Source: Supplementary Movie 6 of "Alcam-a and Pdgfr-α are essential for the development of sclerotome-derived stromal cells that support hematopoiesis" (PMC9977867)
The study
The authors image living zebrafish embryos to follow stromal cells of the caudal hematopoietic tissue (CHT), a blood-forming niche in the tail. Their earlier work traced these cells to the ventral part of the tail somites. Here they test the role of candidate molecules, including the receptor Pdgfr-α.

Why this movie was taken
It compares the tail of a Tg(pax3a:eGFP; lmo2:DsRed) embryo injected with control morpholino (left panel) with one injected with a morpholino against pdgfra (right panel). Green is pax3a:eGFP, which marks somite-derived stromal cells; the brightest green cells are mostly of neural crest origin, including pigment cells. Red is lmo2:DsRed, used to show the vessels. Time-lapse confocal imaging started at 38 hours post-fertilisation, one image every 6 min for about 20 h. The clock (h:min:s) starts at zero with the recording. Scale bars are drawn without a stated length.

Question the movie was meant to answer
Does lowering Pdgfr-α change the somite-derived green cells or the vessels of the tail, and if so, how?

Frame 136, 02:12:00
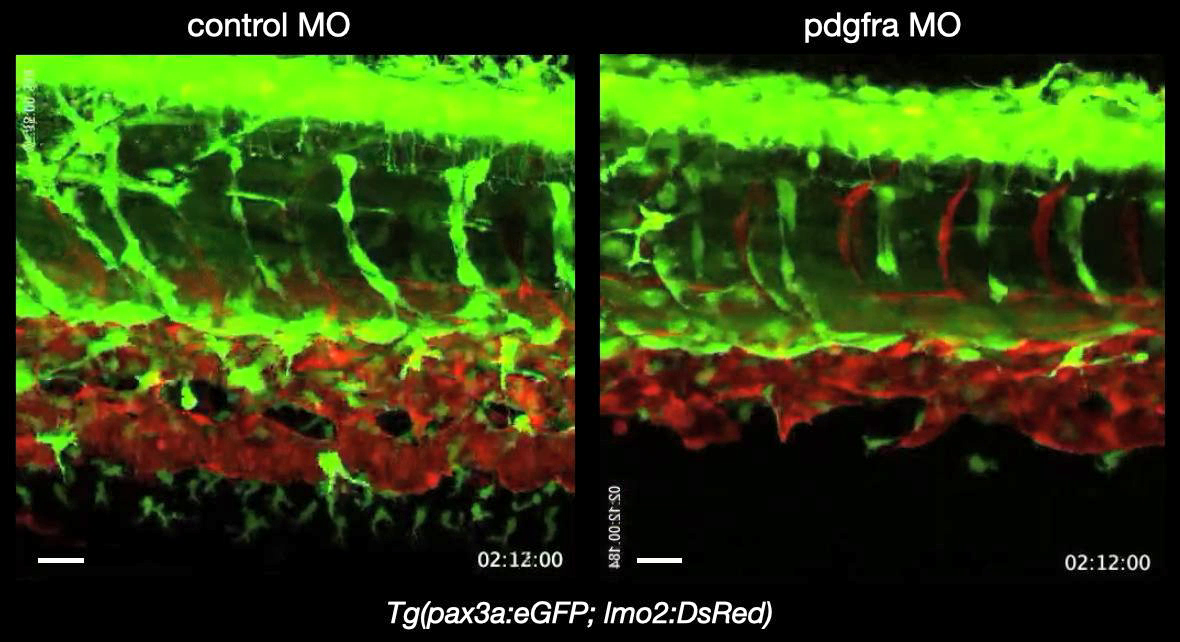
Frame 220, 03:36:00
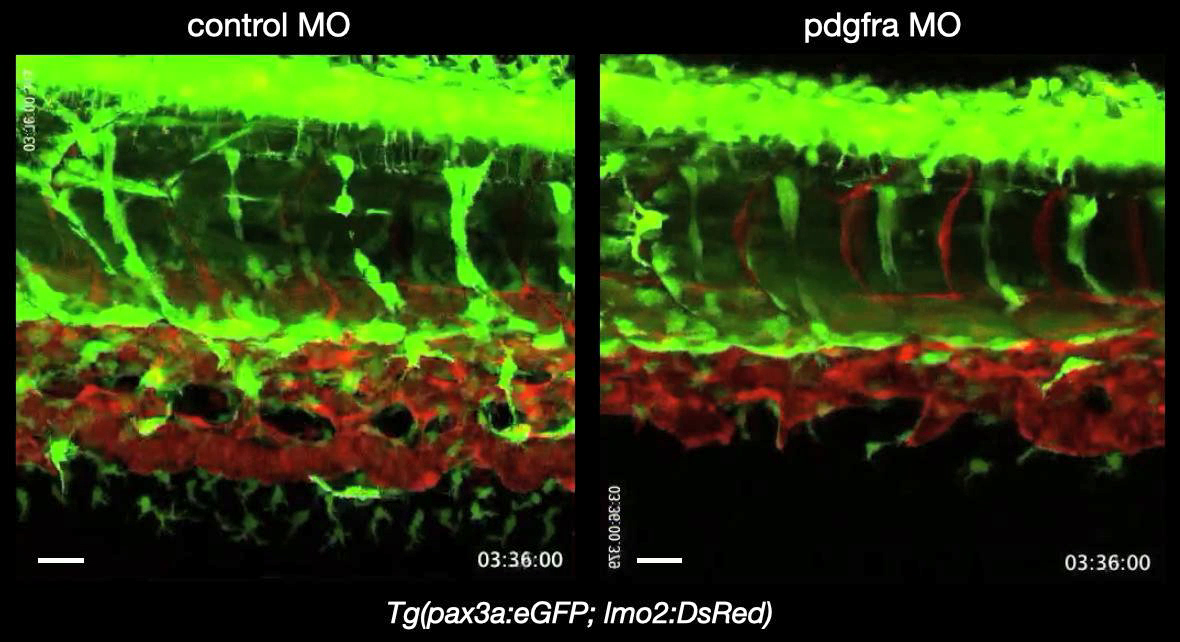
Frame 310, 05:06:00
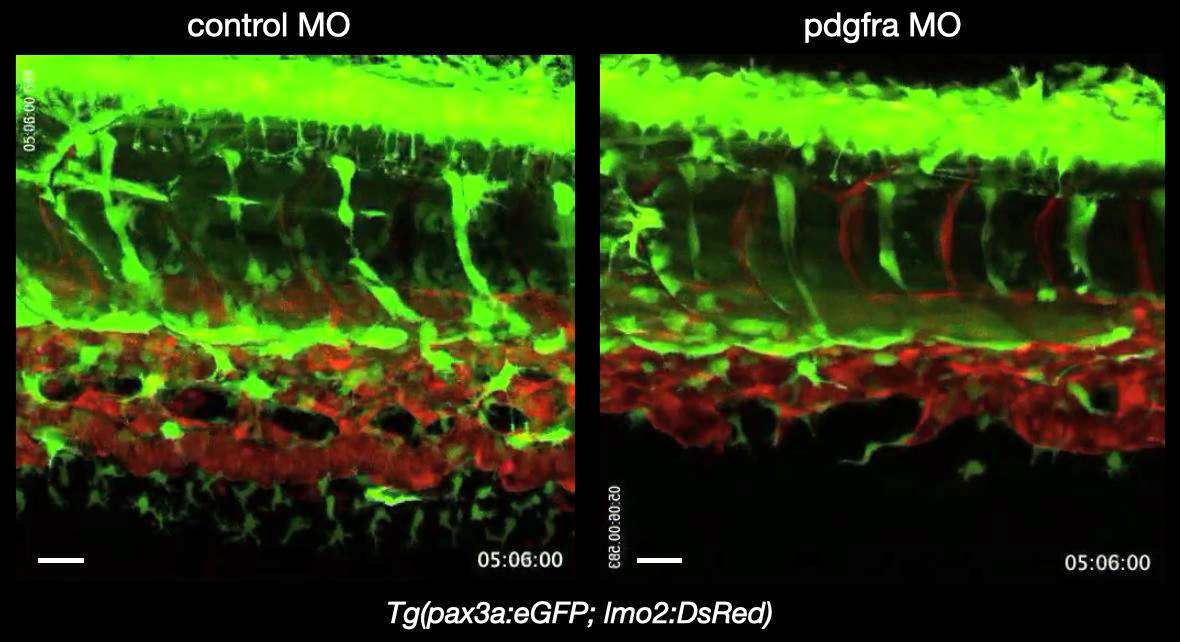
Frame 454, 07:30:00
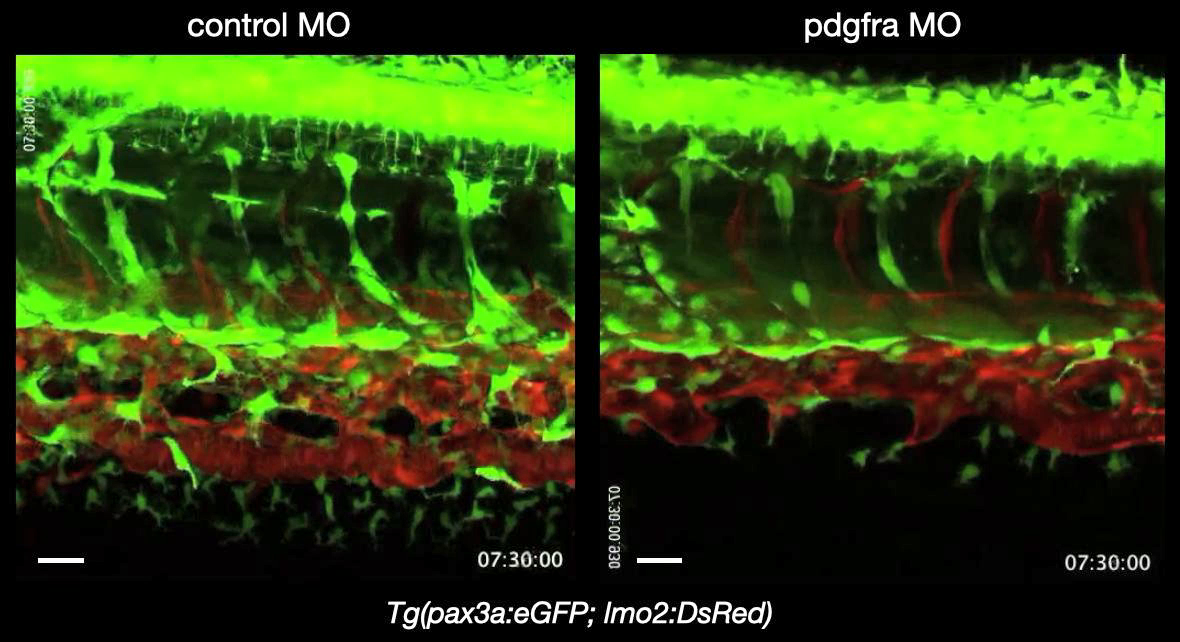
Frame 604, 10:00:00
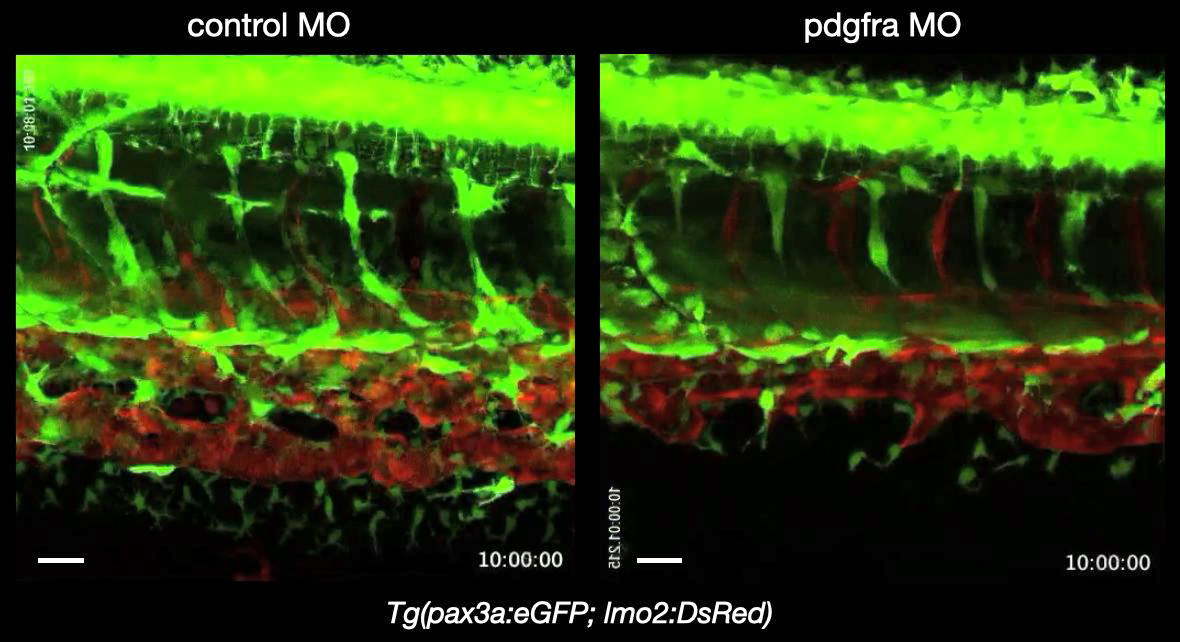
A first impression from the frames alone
A bright, possibly crest-derived cell settles between two niche gaps, dims, and becomes a branched bridging cell. A compact bright pax3a:eGFP-positive cell reaches the tissue between two gaps in the first hours. A cell apparently the same stays there to the end while other bright cells move on. It sends fine processes into a gap from about 13:36. From about 16:00 its body looks dimmer and broader, closer to the moderately positive stroma, while nearby bright cells remain saturated. The residency and morphology are visible; continuous identity is inferred. One possibility is that crest cells can adopt a stromal-like position in the CHT, so brightness may not separate the two lineages cleanly. Alternatives are a pigment precursor at rest, a somite-derived cell that began bright, or a cell sinking deeper in the stack.

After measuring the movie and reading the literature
Bright cell parks between two niche gaps
In the tail blood-forming tissue of one control-injected zebrafish embryo, one very bright green cell (1 of 6 followed there) stays in a pillar between two gaps for most of 20 hours; its brightest area shrinks unevenly while a paler zone around it widens, but its centre stays bright, all six cells followed there gain a paler surround, and its origin cannot be read from the movie.

What cannot be tested comes first. Whether this cell came from neural crest, and whether it became stroma, needs lineage tracing, gene expression and unclipped z-stacks; the movie has none. One test I could run, whether its broadening is special, came out against it.

The caudal hematopoietic tissue is a vein plexus threaded by stromal cells from the somites. In this reporter line those are moderately green, while very bright cells are mostly neural crest-derived, including pigment cells (legend). The first reader saw one bright cell settle between two gaps in the control plexus and come to resemble stroma.

The cell is real and, to the resolution of a projection, is one cell. I followed it through every 6-min step: median overlap of successive outlines 0.84, largest step 3 px. It is in the plexus at frame 1 and from about 8 h stays in the same pillar to the end.

The change is weaker than described. Its clipped area falls from about 330 to 157 px, but had fallen to 127 at 10-11 h and recovered to 230 at 13 h; the core stays at or near clipping. Processes are present by 3 h, and the late strut over the right gap seems to belong to another cell. The pale surround does widen, partly in a step at 15.4-15.9 h with no jump of the whole field. Yet the same measure rises around 6 of 6 plexus cells tracked, including two that do not dim, and around 0 of 2 ventral cells outside the plexus. Flattening of this cell, filling in by neighbouring stroma, and tissue thickening all fit; a foot continuous with the core slightly favours flattening. Saturated area falls in 4 of 6 plexus cells and 0 of 2 ventral cells. Simple bleaching does not explain that, but numbers are small and depth unknown.

Lineage cannot be read. The legend says 'mostly' crest; the cell entered before recording; somite-derived progenitors are labelled only up to 2.5 dpf, so fading would suit them too. PTU makes lack of pigment uninformative.

The paper reports bright cells entering this tissue. Figs 1, 3, 4, 7 and Supplementary Fig. 3 do not follow them at this stage. Figs 4E and 7C count pax3a:eGFP cells, but at 36 hpf. Crest-derived stroma replacing mesodermal stroma is known around the mouse aorta. What remains is one resident bright cell with a changing outline: a prompt for lineage tracing, not evidence of a fate switch.

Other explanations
(a) Overlap of the bright cell with separate GFP-medium stroma that fills in around it: about 28%. For: pale surround rises in 6 of 6 plexus cells and 0 of 2 ventral ones; two-tier image; faint fan-like green below the cell at 3-7 h; separate roof cell. Against: pillar green was background (about 40) at 0-1 h, so no resident cell was there beforehand; the foot is continuous with the core.
(b) Depth, scatter or tissue thickening as main cause: about 12%. For: edge sharpness lowest at 17-18 h, dimming reverses at 10-13 h, pale surround general. Against: upper-left neighbour stays clipped, no correlation drop; no z data.
(c) Somite-derived cell that began very bright: about 7%. For: legend says only 'mostly' crest; paper says pax3a:eGFP labels SCPs up to 2.5 dpf. Against: clipped like the crest streams, but clipping prevents a true comparison.
(d) Cell replacement: about 3%; not seen at 6-min steps in a projection.
(e) Bleaching/compression contribute but do not by themselves explain why 2 of 6 plexus and 2 of 2 ventral cells keep saturated area.
The crest-to-stroma switch is a stronger form of the best reading; scored in the novel case.

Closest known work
Nearest opened: PMC9977867 (source; passages, legends, five figures): same embryo and cell class, bright crest cells entering the CHT. Left as new: only the description that one such cell stays in a pillar with a changing outline. PMC9359911 (mouse AGM; passages read): Wnt1-derived crest stroma replaces mesodermal PDGFRA+ stroma by E13.5; same idea of crest cells in a blood-niche stroma, but lineage-traced, mouse, aorta. PMC7886338 (zebrafish; passages read): sox10:GFP+ posterior cells at 48-70 hpf include twist1a/prrx1 mesenchyme; validation in the passages returned is pharyngeal arch and fin bud, none CHT. PMC12425304 (passages read): pdgfra guides sclerotome-derived fibroblasts; cites the source for stromal reticular cells. Not opened: PMC4381911 (mouse crest-derived bone marrow niche MSCs; abstract), PMC7644104 (sclerotome perivascular fibroblasts), PMC10706262 (plexus pillars). A paper on Pdgf and crest in the HSC specification niche was sought by title and not returned.

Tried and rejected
Rejected: arrival at frame 103; cell swapping at 6-min steps; field-wide jump at 15.4-15.9 h; bleaching as sole cause; late onset of processes. Came out against my reading: the broadening test on comparators, positive in 6 of 6 plexus cells and so not specific. Discarded as measurements: gap-lobe counting (missed thin struts visible by eye); fixed flank regions around the moving centroid (too noisy). No usable comparison: morphant panel (few clipped cells), Movies 2 and 9 (wrong stage or region). Not runnable: lineage, gene expression, z-resolved raw intensity.

